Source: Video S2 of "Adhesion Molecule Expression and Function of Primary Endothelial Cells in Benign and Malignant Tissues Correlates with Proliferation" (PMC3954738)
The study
The authors isolate endothelial cells (ECs) from mouse heart, lung, repair blastema and tumours using an anti-CD31 antibody and magnetic beads that are afterwards released, then compare the cells' surface markers and behaviour in culture.

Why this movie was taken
It is part of the migration assay, in which primary heart ECs, primary tumour ECs and an immortalised heart EC line (H5V) were each filmed; this file is the primary heart ECs. Cells from BALB/c or C57Bl/6 mice (strain not stated for this movie) were seeded at 10,000 per culture insert in a 35 mm dish, in EC growth medium with 10% serum, and filmed after they were allowed to adhere. Single greyscale panel, apparently transmitted light (phase-contrast-like); no fluorescent marker or drug treatment is mentioned. It covers 33 h, played at 30 frames per second; the file has 599 frames. No clock or scale bar is visible in the frames supplied, and the capture interval is not stated.

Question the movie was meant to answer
How do primary heart ECs move on the dish over this time, and do any divide?

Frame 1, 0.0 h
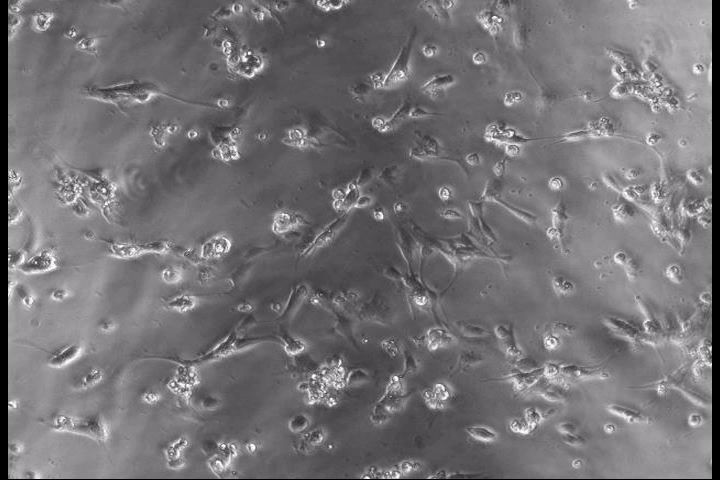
Primary heart endothelial cells have attached to the dish and are at an early, sparse stage of spreading, so most have open substrate around them and few neighbours to hold them in place. In the heart these cells line vessels as a flat sheet, joined by VE-cadherin and CD31 and anchored to basement membrane through integrins. Isolation breaks those contacts. In culture, endothelial cells generally crawl by actin-driven protrusion at the front, new integrin adhesions, and myosin-driven retraction of the rear, while growth factors and serum support both migration and cell-cycle entry. The movie asks how far these unlabelled cells move over 33 h and whether any divide.

The population is uneven now. Some cells are spindle-shaped and well adhered, with long thin processes, and some link into loose, branching chains near the centre, so contacts exist but no continuous monolayer does. A few processes end in thin, curved edges that are probably lamellae, though a still frame cannot separate advancing protrusions from trailing tails. Many other bodies are round and refractile, single or in grape-like clumps; these are probably poorly attached, dying or aggregated cells from the isolation. A rounded cell could also be in mitosis, so only later separation into two daughters would show division.

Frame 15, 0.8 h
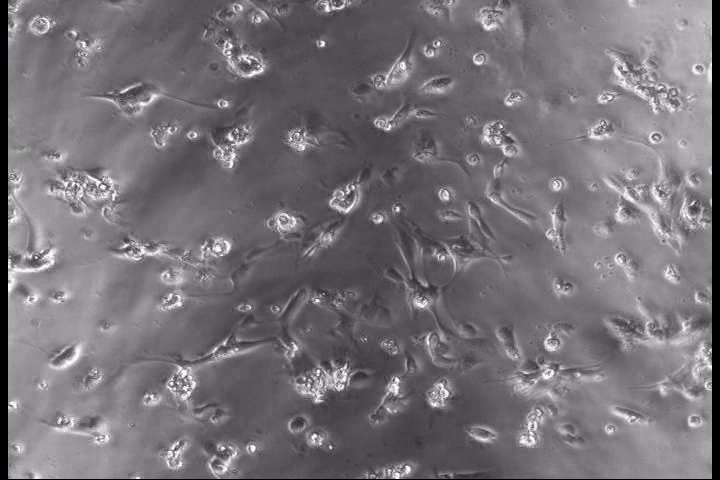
The adhered cells are already remodelling their shape and contacts, but over 50 minutes they reshape more than they travel. Near the lower centre, a compact, refractile cell or small group opens within about 20 minutes into a flatter, curved form. This suggests that some of the round bodies are viable and still spreading, as actin pushes the edge out and new integrin adhesions hold it, so the earlier suspicion of dying or poorly attached cells cannot apply to all of them.

Other contacts are lost. In the upper right, the thin process joining a spindle cell to a neighbouring clump is gone by the next recorded time point and its stump stays short, probably because a weak adhesion gave way under actomyosin tension. At upper left, a spindle cell draws its body into a compact triangle while keeping its long tail.

The central network persists, and a refractile round body appears inside it late in the interval. It could be a rounding cell or one that has moved in; no division into daughters is visible.

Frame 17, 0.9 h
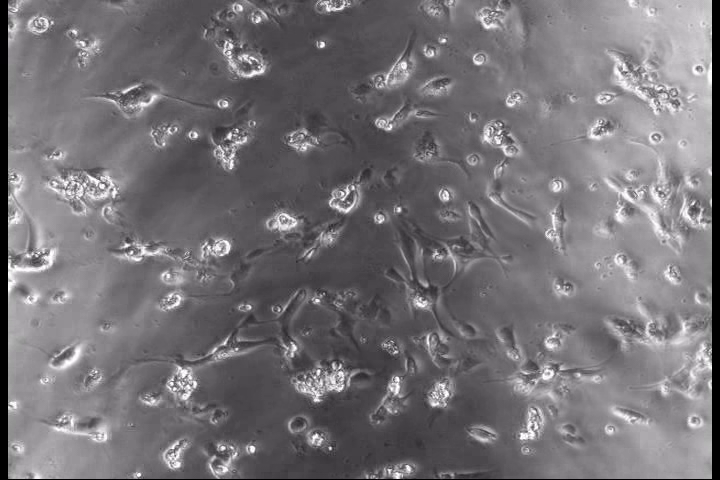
Over these few minutes the adhered endothelial cells essentially hold their positions, so their crawling is too slow to show on this timescale. The branching central network keeps its links, and the long-tailed spindle cell at upper left keeps both its body position and its anchored tail, which suggests that adhesion and contractile tension are roughly balanced for now.

The broken process in the upper right has not reconnected, and the same cell is now losing its other link. The curved process rising from the cell group below it, earlier continuous with the cell body, is separated from it by a narrow gap. The cell shortened after the first break, so its contraction is probably pulling against this second contact too, although a thread too fine to see could remain.

Smaller changes occur among the refractile bodies. A short column of them at lower right rearranges, as a loosely attached aggregate would. The round body inside the network stays refractile but irregular, and no daughter pair appears, so it gives no evidence of mitosis.

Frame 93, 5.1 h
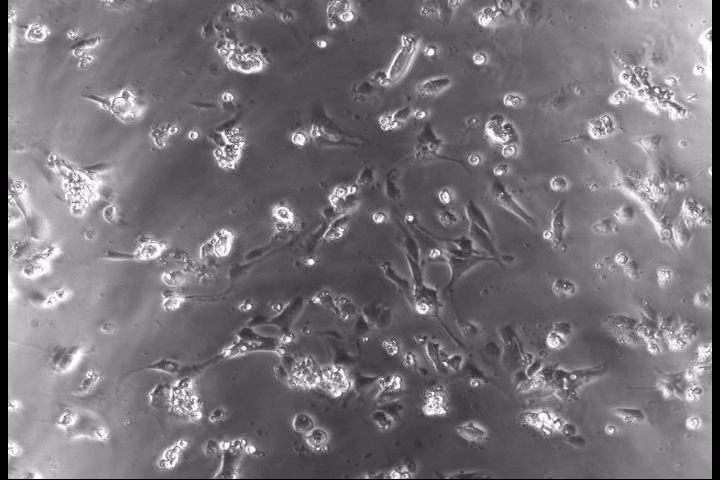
Over these four hours the endothelial cells pull in thin extensions and spread flatter edges, so shape change still outpaces net travel. The long-tailed cell at upper left loses its balance early: by 1.6 to 2.3 h its body has come apart from the tail and then rounds up, while a short dark strip stays on the dish. Contraction probably overcame a thin, weak link, though the strip could be a neighbouring cell it had been touching.

The star-shaped group at lower right goes the other way. Its left-pointing spikes are gone by about 1.4 h and thin sheets broaden around it, as expected when lamellae replace spikes and adhesion area grows, though one new fine process appears on its lower side near 3 h. Above the network, a flat cell spreads clear of the refractile body it had overlapped.

The central network keeps its loop, but its lower arm thins to a thread, probably stretched under tension. At left, a broad clump draws into a compact triangle. A small spindle above the network rounds into a refractile ball by 4.4 h, through retraction or mitotic rounding; it is still single at 5.1 h, and no body can be followed into two daughters.

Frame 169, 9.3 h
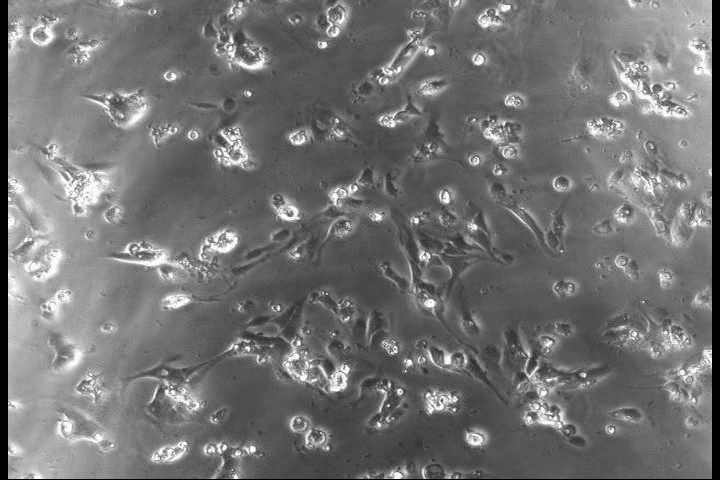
The clumps are loosening into attached cells, and neighbouring cells are making new contacts, while most bodies stay near where they were. The clearest case is right of the central network, where two cells reach toward each other: the upright neighbour puts out a short side lobe by about 6 h, the spindle cell's tip meets it at about 6.8 h, and from 7.3 h the tip lies against the neighbour's body and stays. This fits actin-driven protrusion along held adhesions; whether VE-cadherin junctions form cannot be seen.

The large clump at the right edge flattens, with smooth sheets replacing part of its granular mass, and the compact triangular cell at upper left broadens. Both suggest that viable cells were held within aggregates and needed hours to rebuild integrin adhesions.

Not every contact lasts. The thinned lower arm of the central network parts between about 7.7 and 8.5 h: the far half is left as the tail of a small cell below, and the near half draws back into the network's corner, so stretching ended in separation. The loop above stays open. The small spindle that had rounded by 4.4 h flattens again at about 8.2 h as one cell, so its rounding was retraction, not division. No division can be followed.

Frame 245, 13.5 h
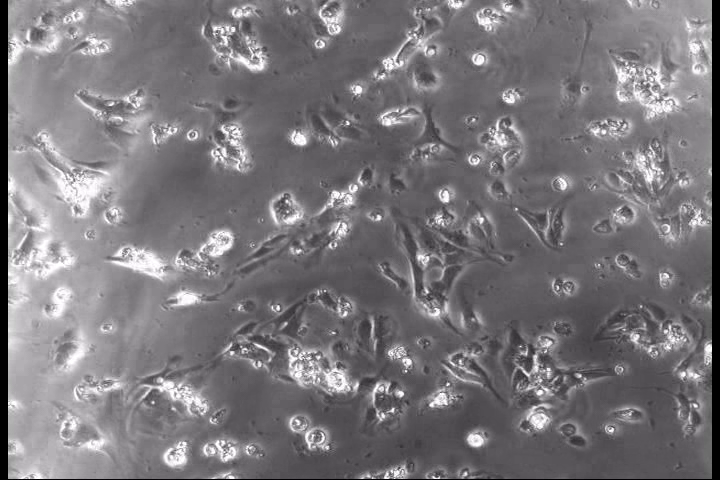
The cells are now spreading out of their aggregates and tightening existing contacts, mostly without net travel. The pair right of the central network keeps the junction point formed earlier. From about 11.4 h the spindle cell broadens, and by 12.7 h a flat sheet fills much of the angle between the two. Contact has therefore lasted for hours, with protrusion directed along the neighbour; cadherin adhesion probably holds it, but is not visible here.

At lower right, the granular clump resolves by 12 to 13 h into long, sharp-edged cells, with refractile bodies left along one side. The clump above it, earlier smooth-sheeted, becomes a fan of narrow processes. This supports viable cells within aggregates, slowly rebuilding adhesions while unattached material stays behind.

The central network draws in on itself: cells at the rim of its loop broaden and the opening shrinks to roughly half its area. At upper right a faint, flat cell is the first to creep measurably, its body moving away from the top edge by about one body width from 10 h on with a long thin process behind it. A touching round pair right of the network was already present at 9.3 h and has not flattened, so it does not show a new division.

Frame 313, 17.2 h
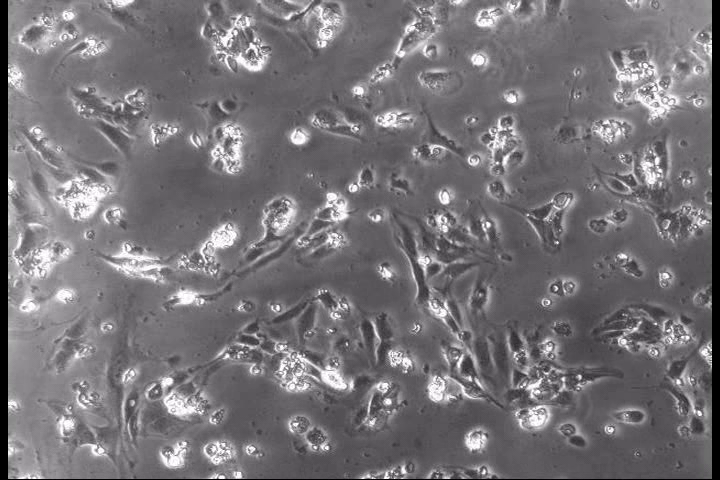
The endothelial cells are now linking separate groups into longer chains, so the culture is becoming more connected without becoming a sheet. The central network's lower tip meets elongated cells below it from about 15 h, and by 17.2 h they form a nearly continuous bridge to the lower-right group. The network's shrinking opening is overrun by about 16 h, when a compact dark cell body lies in it, and its right-pointing arm shortens, which suggests that cell-cell contact and tension are reorganising together; new junctions are probable but unseen.

The clearest migration is at upper right. The faint cell there crawls on by about two body widths, mostly between 13.5 and 16.5 h, and the long process is its tail, thinning to a thread behind it. Front protrusion has outpaced release of the rear adhesion. At lower left, a long, thin cell stretches away from the clump beside it from about 15 h. The contacting pair right of the network broadens into a three-pointed form, meeting a round body that had lain above it.

Flat cells gather around the large clump at left, one first visible at its rim near 16.8 h, which fits release from the clump. Nearby, two touching round bodies gradually separate. They were already distinct at 13.5 h and do not flatten, so division is not established.

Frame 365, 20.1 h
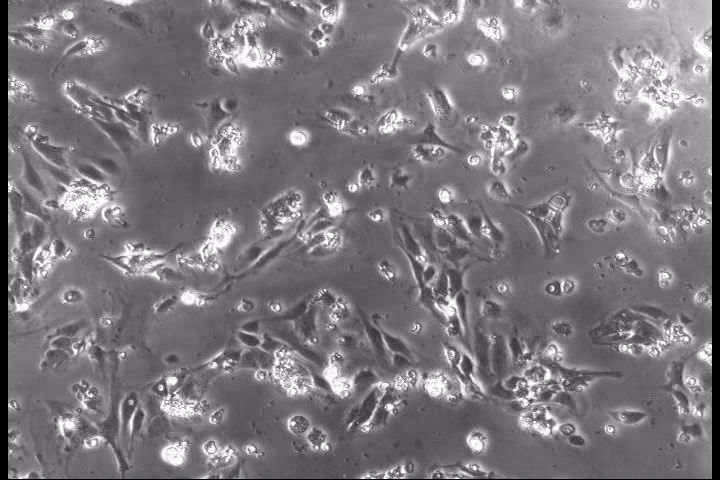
The endothelial cells keep reshaping and packing together, and some shift position by about a cell length. The clearest is the flat oval cell above the centre. It rounds by about 18.7 h, then lengthens along a new axis toward the triangular cell below, which draws in its upward process. This fits repolarisation, with protrusion restarting on another side.

The central loop is gone. By 19.3 to 20.1 h several dark, closely apposed cells fill the space it enclosed, so part of the cord-like network has become a small patch; where the extra bodies came from is not visible. At left, flat cells around the clumps have also increased since 17.2 h. One round body there, the inner of the separated pair, loses its bright halo between 19.0 and 19.7 h and becomes a dark, flat oval. That is a single cell spreading very late, and it shows that new flat cells need not come from division.

At lower left, a small refractile body beside the long flat cell stretches into a spindle by 17.7 h, holds that shape for about two hours, then is lost by 19.8 h. The flat cell becomes a sharply outlined stalk with side arms, probably by rapid retraction. At upper right the crawling cell's tail disappears and the cell stays beside a small clump. No division can be followed.

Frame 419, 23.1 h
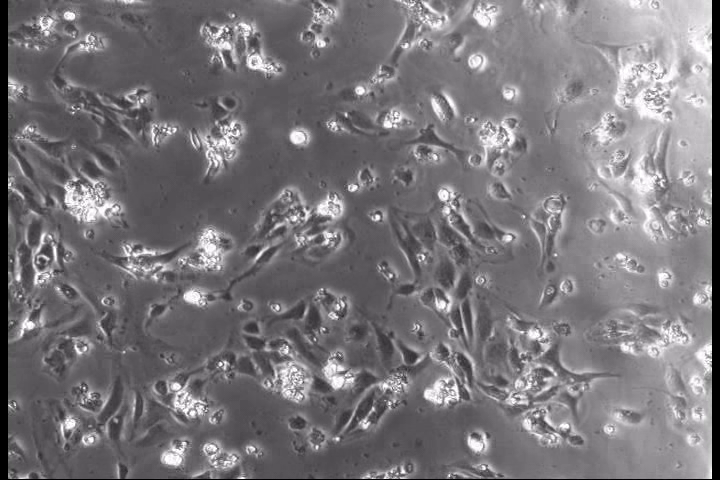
The endothelial cells are still trading one adhesion for another, and two of them now travel by about a body length. At the left edge of the central network, a cell sends a forked protrusion onto open substrate from about 20.4 h, then draws its dark body out after it, clear of the network by 22.7 h. This is the usual crawling sequence of protrusion, anchoring and pulling the body forward. At upper right, the cell that had crawled away from the top edge turns back toward it from about 21.6 h, gaining a sharp outline and leaving a thin tail on the side it came from, so its polarity has reversed.

Bodies that stayed round for many hours also spread. In the touching pair right of the network, one partner, already dark, lengthens from about 21.2 h into a small tailed spindle while the other stays round; the pair is too old to be a fresh division. At left, the body that flattened earlier elongates by 21.9 h.

Just above the pair, the three-pointed cell draws in its sides and extends one long leg by 22 h, probably as contraction narrows the body between held adhesions. The lower-right group keeps its long process and forms angular arms with concave edges, as expected under tension. At upper left, a tailed cell joins the nearby elongated group by about 22.6 h. No division can be followed.

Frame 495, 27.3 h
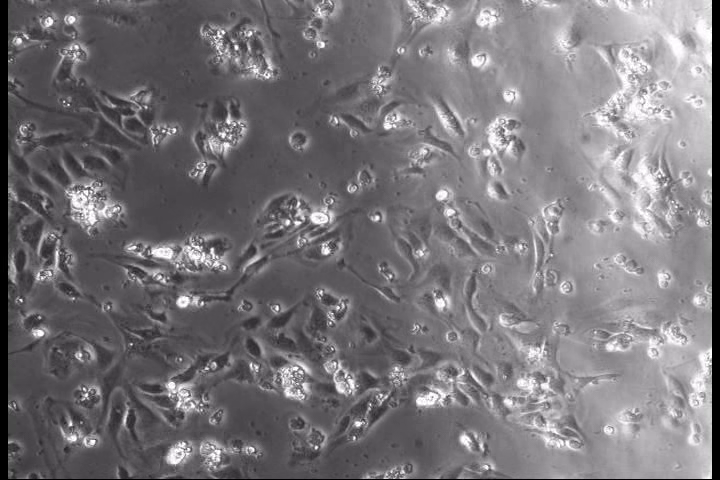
The endothelial cells now break up one of their chains while still exploring, and more bodies change position. The bridge below the central network thins from about 24.4 h: its bundled cells draw apart, and by 27.3 h what appear to be two narrow cells joined end to end stand largely alone as a curved strand. Junctions and matrix adhesions are probably being released, so the earlier bridge was reversible. The cell that left the network moves farther into the gap on its left, then stretches from about 25.4 h until it nearly spans the gap.

The crawling cell at upper right continues to the top edge, more than two body widths since 23.1 h. At left, in contrast, the flat cells hold together and their patch becomes nearly continuous. The late-spreading tailed cell shortens, meets the long leg of the cell above by 25.2 h, then rounds beside it, so its spreading was temporary.

Above the lower-right group, a tapered cell shortens from 25.9 h while a smooth, pale bulge swells from its side to nearly its own size by 27.3 h. The two lobes are unlike, so a large membrane bleb in a failing cell is more likely than division. The isolated bright round body in the upper middle turns dark abruptly near 25.0 h without spreading, probably losing membrane integrity and dying.

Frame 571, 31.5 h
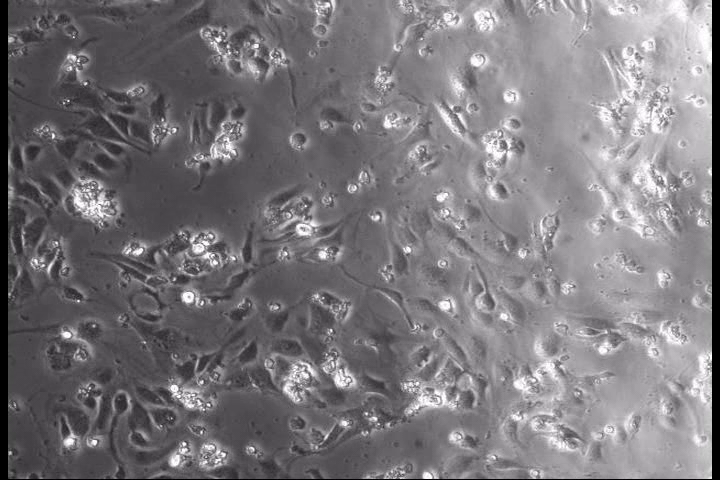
The endothelial cells now loosen some of their bundles and extend long processes, but mostly keep their bodies where they are. In the spindle left of the central network, the body shifts back and forth by well under its own length, while its lower tip reaches across the gap to a small refractile clump by about 30.7 h. The cell is therefore lengthening between two anchored ends rather than crawling. A slender cell at upper left-centre pushes its process into open substrate, mostly by 30.1 h, then nearly halts.

The smooth, domed group left of that spindle opens by 29.4 h into separate narrow processes, while the bundle below it splits into distinct spindles, probably as shared contacts and tension are released. The loosening is local: the patch of flat cells at far left stays closely packed. The long leg right of the network shortens, but the lower-right group keeps its long process.

The curved strand breaks up by about 28.8 h into cells lying side by side, and one of them contracts into a swollen, single-tailed body by 31.5 h. The pale bulge on the tapered cell shrinks from about 28.4 h and is gone by 29 h, leaving a small bright body beside a flat cell. No two spreading daughters come from it, which fits blebbing and probable death. A bright body below the domed group looks two-lobed at 28.6 h but single afterwards.

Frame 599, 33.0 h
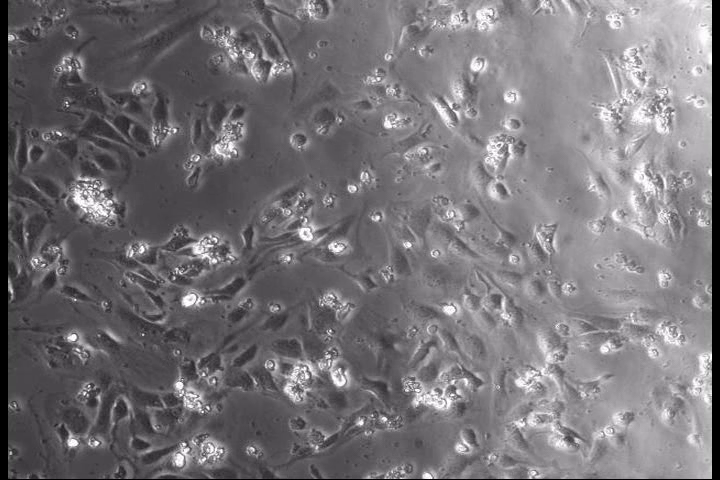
The endothelial cells end the movie still releasing contacts and pulling in processes faster than they travel. The clearest case is the spindle left of the central network, which had stretched across the gap. Its lower tip comes free of the small refractile clump by about 32.2 h, then the cell shortens steadily toward its other end, leaving a compact dark body by 33.0 h. Actomyosin contraction probably took over once that adhesion failed, while the opposite end held.

Nearby, the swollen, tailed cell gains a second rounded body beside it from about 32.2 h, and two lie side by side by 32.5 h. A flat neighbour already lay on that side while the tailed cell was single, so two neighbours rounding in turn is the simpler reading; the first cell's tail also persists, without clear mitotic rounding. The movie ends before either spreads again, so division cannot be fully excluded.

At right, an oval granular cell becomes a concave-sided triangle, consistent with tension between anchored corners. The flat cells at left keep their packed contacts. Over 33 h, these cells mainly reshape and exchange contacts; few crawl far, and no division is established.

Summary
Primary heart endothelial cells, separated from their vessel sheet, rebuild adhesions to the dish and to each other. In cultured endothelium, actin protrusion, integrin and cadherin adhesion, and actomyosin contraction drive this; none is labelled here. At 0 h the cells are sparse: spindles, a loose central network and many refractile clumps. In the first 5 h fine processes shorten and broader edges appear. From about 5 to 17 h neighbours make contact, flat cells emerge around clumps and chains link, while one network arm stretches and parts near 8 h. From 17 to 33 h cells fill the former central network and build a packed patch at left, even as individual bridges break and processes retract.

The net result is more attached, flat, touching cells. Large gaps remain, so the culture is denser and better connected but not a complete monolayer. Many clumps stay refractile throughout.

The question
Most cells that can be followed stay near their starting place and extend, retract and swap contacts. A minority truly crawl. The best example, at upper right, moves about two body widths away from the top edge between 13.5 and 17.2 h, pauses, then reverses and returns to the edge by about 27 h, trailing a thin tail each way. Another cell leaves the central network between 20.4 and 25 h. There is no common direction, and without a scale bar speeds cannot be given in micrometres.

No division was found. In the H5V movie of the same study, a dividing cell rounds up brightly and gives two flat daughters within about 1.5 h, and more than 20 such events can be picked out. The same search found none among the heart cells. Candidates here fail on inspection: a cell that rounds at 4.4 h re-spreads as one at 8.2 h, the two-lobed cell at 26 to 29 h carries a transient pale bulge, and the rounded pair at 32.5 h is probably two neighbours. Divisions inside bright clumps or under late glare could still be missed.

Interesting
1. Flat cells accumulate around persistent clumps, notably at left, from about five beside the large clump and the group above it at 13.5 h to well over a dozen by 27 to 28 h, without visible mitoses. Late spreading is seen directly when a round body flattens at 19.0 to 19.7 h. Release of viable cells from clumps is therefore the likelier main source, with arrivals from nearby also possible; confidence is moderate. Nuclear live-labelling with EdU and a viability dye would separate these sources.

2. The central open network becomes a filled patch: its opening shrinks by 13 h, is overrun by 16 h and holds several apposed cells by 20 h. Adding cells and contacts may convert cords into early sheet-like endothelium, although overlapping layers are possible. Confidence is moderate. Live VE-cadherin imaging, with ZO-1 and CD31 staining, would test this; αSMA and PDGFRα would check whether the spindles are contaminating mural cells or fibroblasts, or endothelial cells in mesenchymal transition.

3. The isolated round body in the upper middle stays bright for many hours, then darkens within about a quarter of an hour near 25.0 h and is still round at 33.0 h. Abrupt loss of membrane integrity after failed spreading is plausible, with moderate confidence. Propidium iodide and a caspase-3/7 reporter would test it; coating with fibronectin would show whether adhesion rescues such cells.

